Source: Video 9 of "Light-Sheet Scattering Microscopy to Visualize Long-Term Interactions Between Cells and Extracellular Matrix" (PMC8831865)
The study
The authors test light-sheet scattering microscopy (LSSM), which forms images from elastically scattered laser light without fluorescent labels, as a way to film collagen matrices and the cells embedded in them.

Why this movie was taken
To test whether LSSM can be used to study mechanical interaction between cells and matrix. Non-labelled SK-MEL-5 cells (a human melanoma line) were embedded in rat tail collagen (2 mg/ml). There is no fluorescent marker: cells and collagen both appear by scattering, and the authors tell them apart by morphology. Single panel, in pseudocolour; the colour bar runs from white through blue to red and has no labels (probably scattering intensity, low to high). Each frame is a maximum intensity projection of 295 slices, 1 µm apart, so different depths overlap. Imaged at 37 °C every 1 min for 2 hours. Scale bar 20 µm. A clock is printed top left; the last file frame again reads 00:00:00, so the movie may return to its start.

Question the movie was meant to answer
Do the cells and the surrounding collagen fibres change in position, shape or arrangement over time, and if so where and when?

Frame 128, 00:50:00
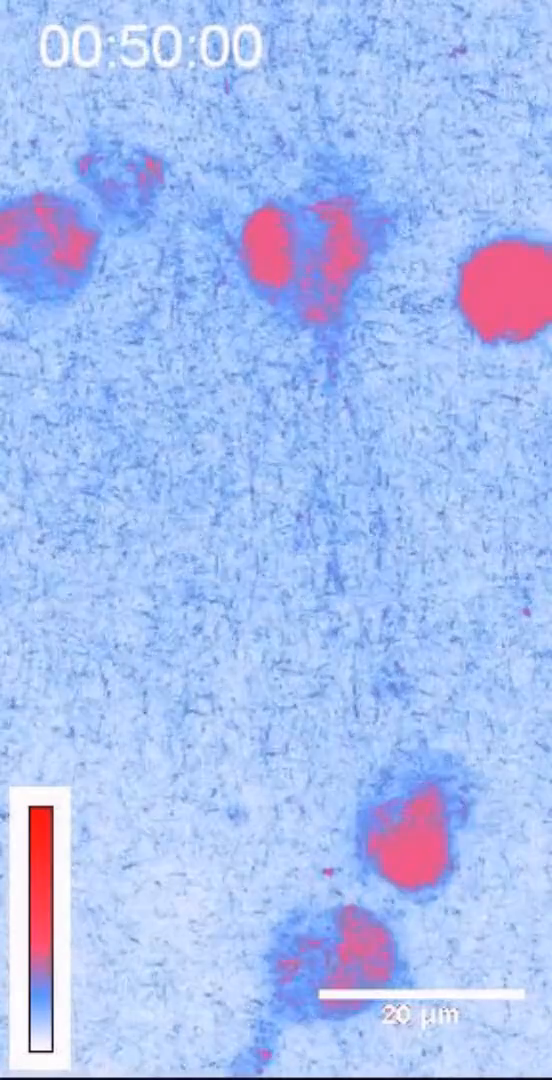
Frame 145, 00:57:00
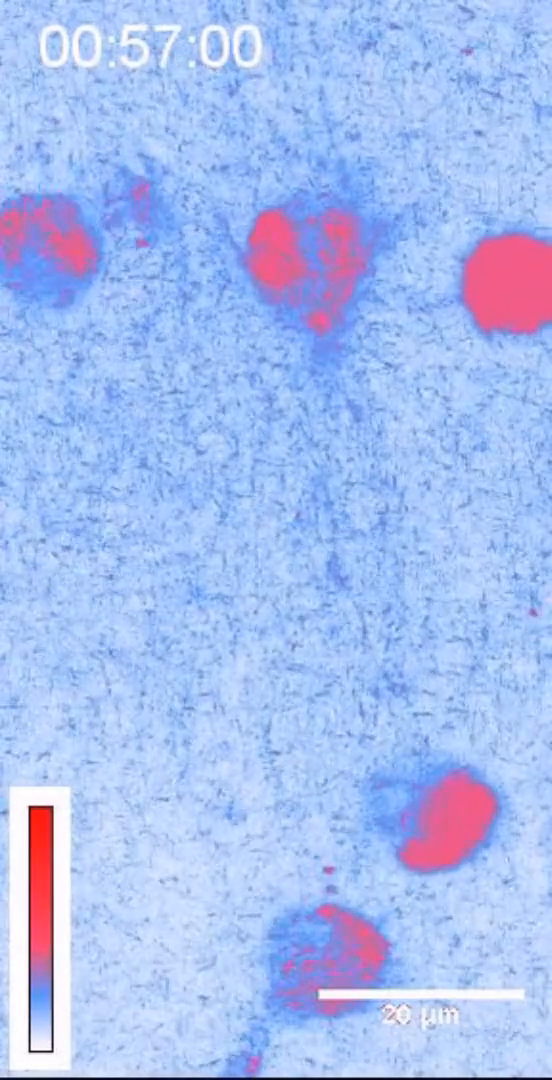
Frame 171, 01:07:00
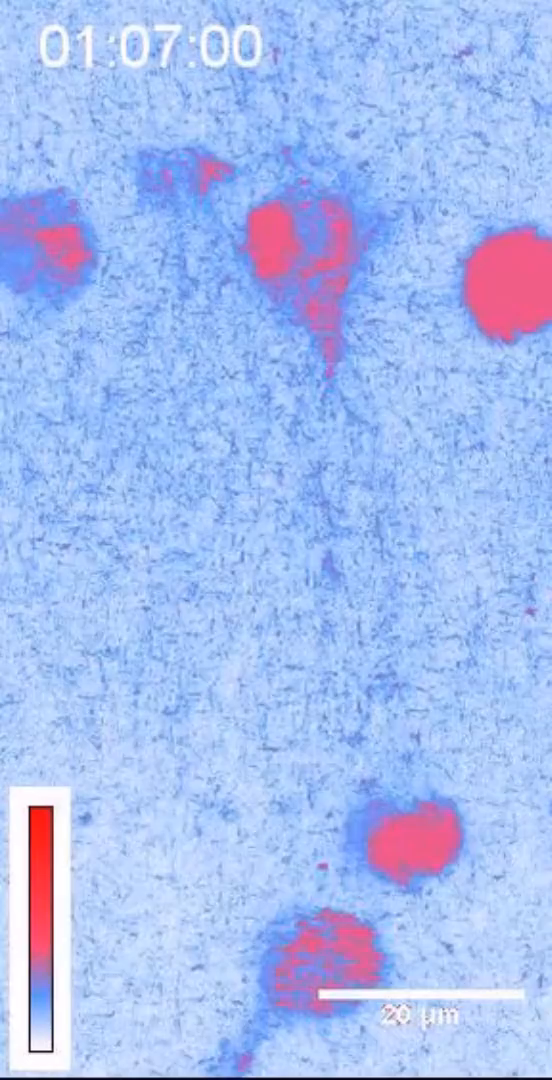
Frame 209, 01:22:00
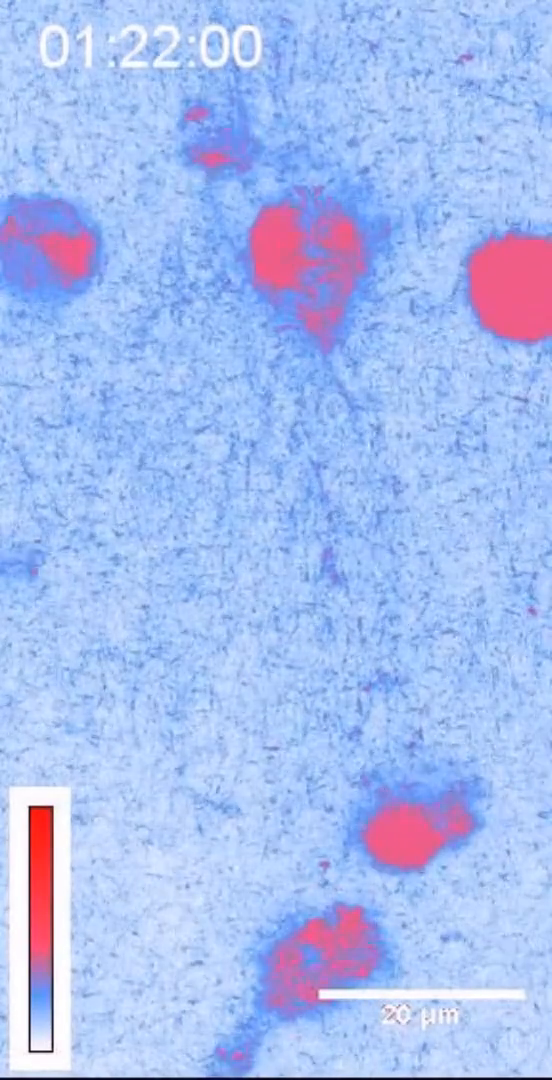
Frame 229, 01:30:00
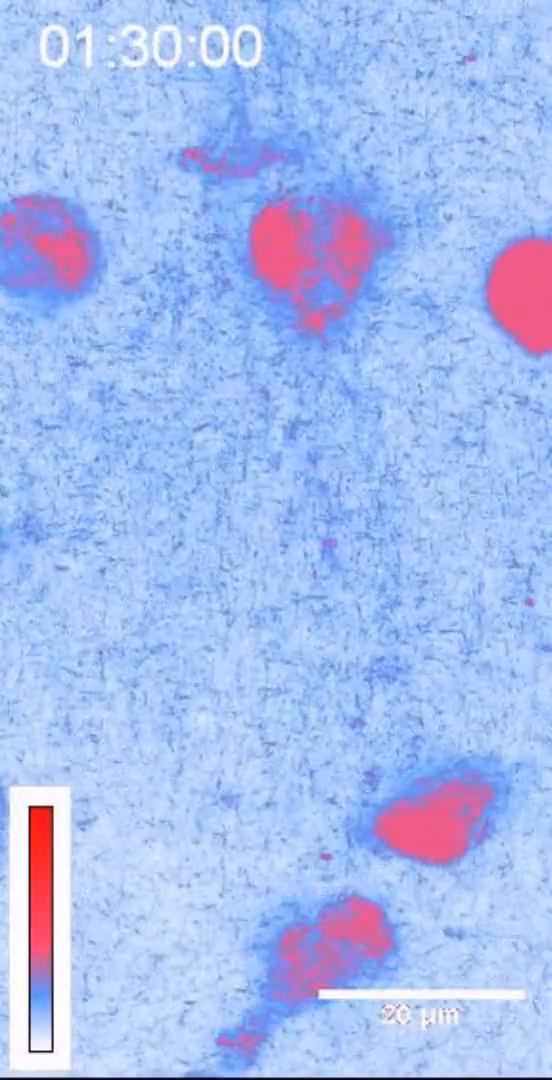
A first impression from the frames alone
A small body shuttles from one melanoma cell to another and partly back, changing shape throughout. Seen: the body lies beside the left-edge cell at about 00:41-00:54 and nears the upper central cell by 01:08-01:15. It sits above that cell at 01:22-01:35 as an upright and then flattened form with thin arms, and its dense part heads back toward the left-edge cell at 01:46-01:59. It alternates between ring, narrow remnant, triangle and flattened sheet. The left-edge body does not follow it, so a simple protrusion cannot explain the path. Inference: it is a small separate cell or a motile fragment. Established knowledge: cell fragments without a nucleus can crawl in some systems, so motility alone does not identify it.

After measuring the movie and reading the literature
Small crawling body roams between two melanoma cells
In one label-free movie of melanoma cells in collagen, one small shape-changing body, about half a cell wide, moves from beside one large cell to a second cell, and its densest part moves partly back; it is probably a small crawling cell or a shed piece of one, and the movie cannot tell which.

First, what could not be tested: nucleus, volume, depth and viability. Nothing in this projected, label-free movie identifies the body, and how it arose is unknown. The claim concerns one body in one movie.

A small body does move between two large melanoma cells. It was segmented in 103 of 103 distinct images from minute 17 to 119, against 0 of 120 in an empty collagen region, and the main path survives a change of threshold from 80 to 100. It stays beside the left cell from 00:41 to 00:54, moves 6.6 um towards the central cell by 01:09 and 6.1 um further to lie above it by 01:36. From 01:46 a dense part moves 7.5 um back. The first reader described this well but began late: the body is already outside the left cell at 00:16.

Two measurements narrow the claim. Around minutes 23-31 the steps reach 4.3 um and the area nearly vanishes, so one identity is safe only from about 00:36. On the return, the blob of 43-57 um2 becomes up to four pieces totalling mostly about 40 um2; the part going back is mostly 20-36 um2, and 6-12 um2 stays at the central cell. The blob above that cell may therefore have included that cell's own protrusion, or the body may have divided.

Is it a lobe of the left cell? From minute 60 the projected gap exceeds 2 um in 60 of 60 images, and the brightest joining path beats a mirrored control in only 1 of 60, while an added faint line is found in 60 of 60. A thinner tether remains possible; the source paper shows ultrathin filaments. The left cell's larger mask while the body lies on it counts for merging. Contact with the central cell is unresolved: 24 of 60 images have gaps of 2 um or less, and no link test was run there.

I judge a separate amoeboid body about 75% likely: a small whole cell 48%, a fragment 27%. A second faint body at the left edge, with no large cell beside it in view, slightly favours small independent cells. Size cannot decide, as depth and scale are uncertain.

The source paper uses the movie for collagen alignment; the body is visible in Fig 3E,F but no mention was found. Five other movies offer no comparable field. The nearest opened paper, PMC11906356, reports motile nucleus-free blebbisomes and blebbisome-like release by melanoma cells in collagen. What remains new is a longer track past two cells, without identity. The deposited z stacks could settle depth, tether and volume.

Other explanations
1. Lobe or tethered protrusion of the left cell: about 7%. For: early merging and the mask growth above; the paper shows thin filaments seen only by scattering. Against: 60 of 60 gaps and the negative link test.
2. Partly the central cell's own protrusions: likely for part of the outline at 01:22-01:59, about 8% for the whole track. For: 24 of 60 images within 2 um, and 6-12 um2 stays by that cell when the dense part leaves. No link test was run on this side. Against: it is a ring beside the left cell at 00:41-00:54.
3. Two or more bodies at different depths joined into one track: about 8%. For: large steps at minutes 23 and 31, pieces on return. Against: from minute 41 no step exceeds 2.7 um.
4. Drift, splice or display artefact: about 2% (31 against).
5. Passive or apoptotic debris: unlikely but untested for viability; it counts within the fragment share only if it moves actively.

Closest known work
PMC11906356 (opened by keyword passages), nearest: blebbisomes, nucleus-free, average about 10 um and up to 20 um, motile independently of cells; MV3 human melanoma cells in 3D rat-tail collagen release blebbisome-like structures in a 400 s light-sheet film. Same: melanoma, collagen, light-sheet, size class, reshaping. Differs: release is filmed there and the class was tested for organelles and lack of a nucleus. Left as new here: one body followed for about 80 min past two cells without label, with no identity test.
PMC8831865 (source, opened): Fig 3D, a T cell moving back and forth in collagen channels, similar motion by an identified whole cell.
Abstracts only: PMC4484459 (large oncosomes, 1-10 um), PMC12341899 (enucleated cells still move), PMC4651903 (amoeboid melanoma migration).

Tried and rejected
A first component list swapped the body with cell edges; replaced by a continuity tracker checked on overlays. 'Steps are continuous' in my first version was unmeasured and is withdrawn for minutes 22-32. 'The body comes partly back' is narrowed to its dense part. 'No second cell type was added' is withdrawn. Mass exchange with the left cell is undecidable (edge-cut). The central-cell mask grew from 16,045 to 17,663 px2 as the body came close and was 16,511 at minutes 100-106; overlap makes it uninterpretable. Automatic scale-bar reading failed; 206 px for 20 um was taken from the stills, and Fig 3F by eye suggests a 15-20% different scale. The second body was too faint and edge-cut to track. The search for SK-MEL-5 bleb migration gave no direct match.

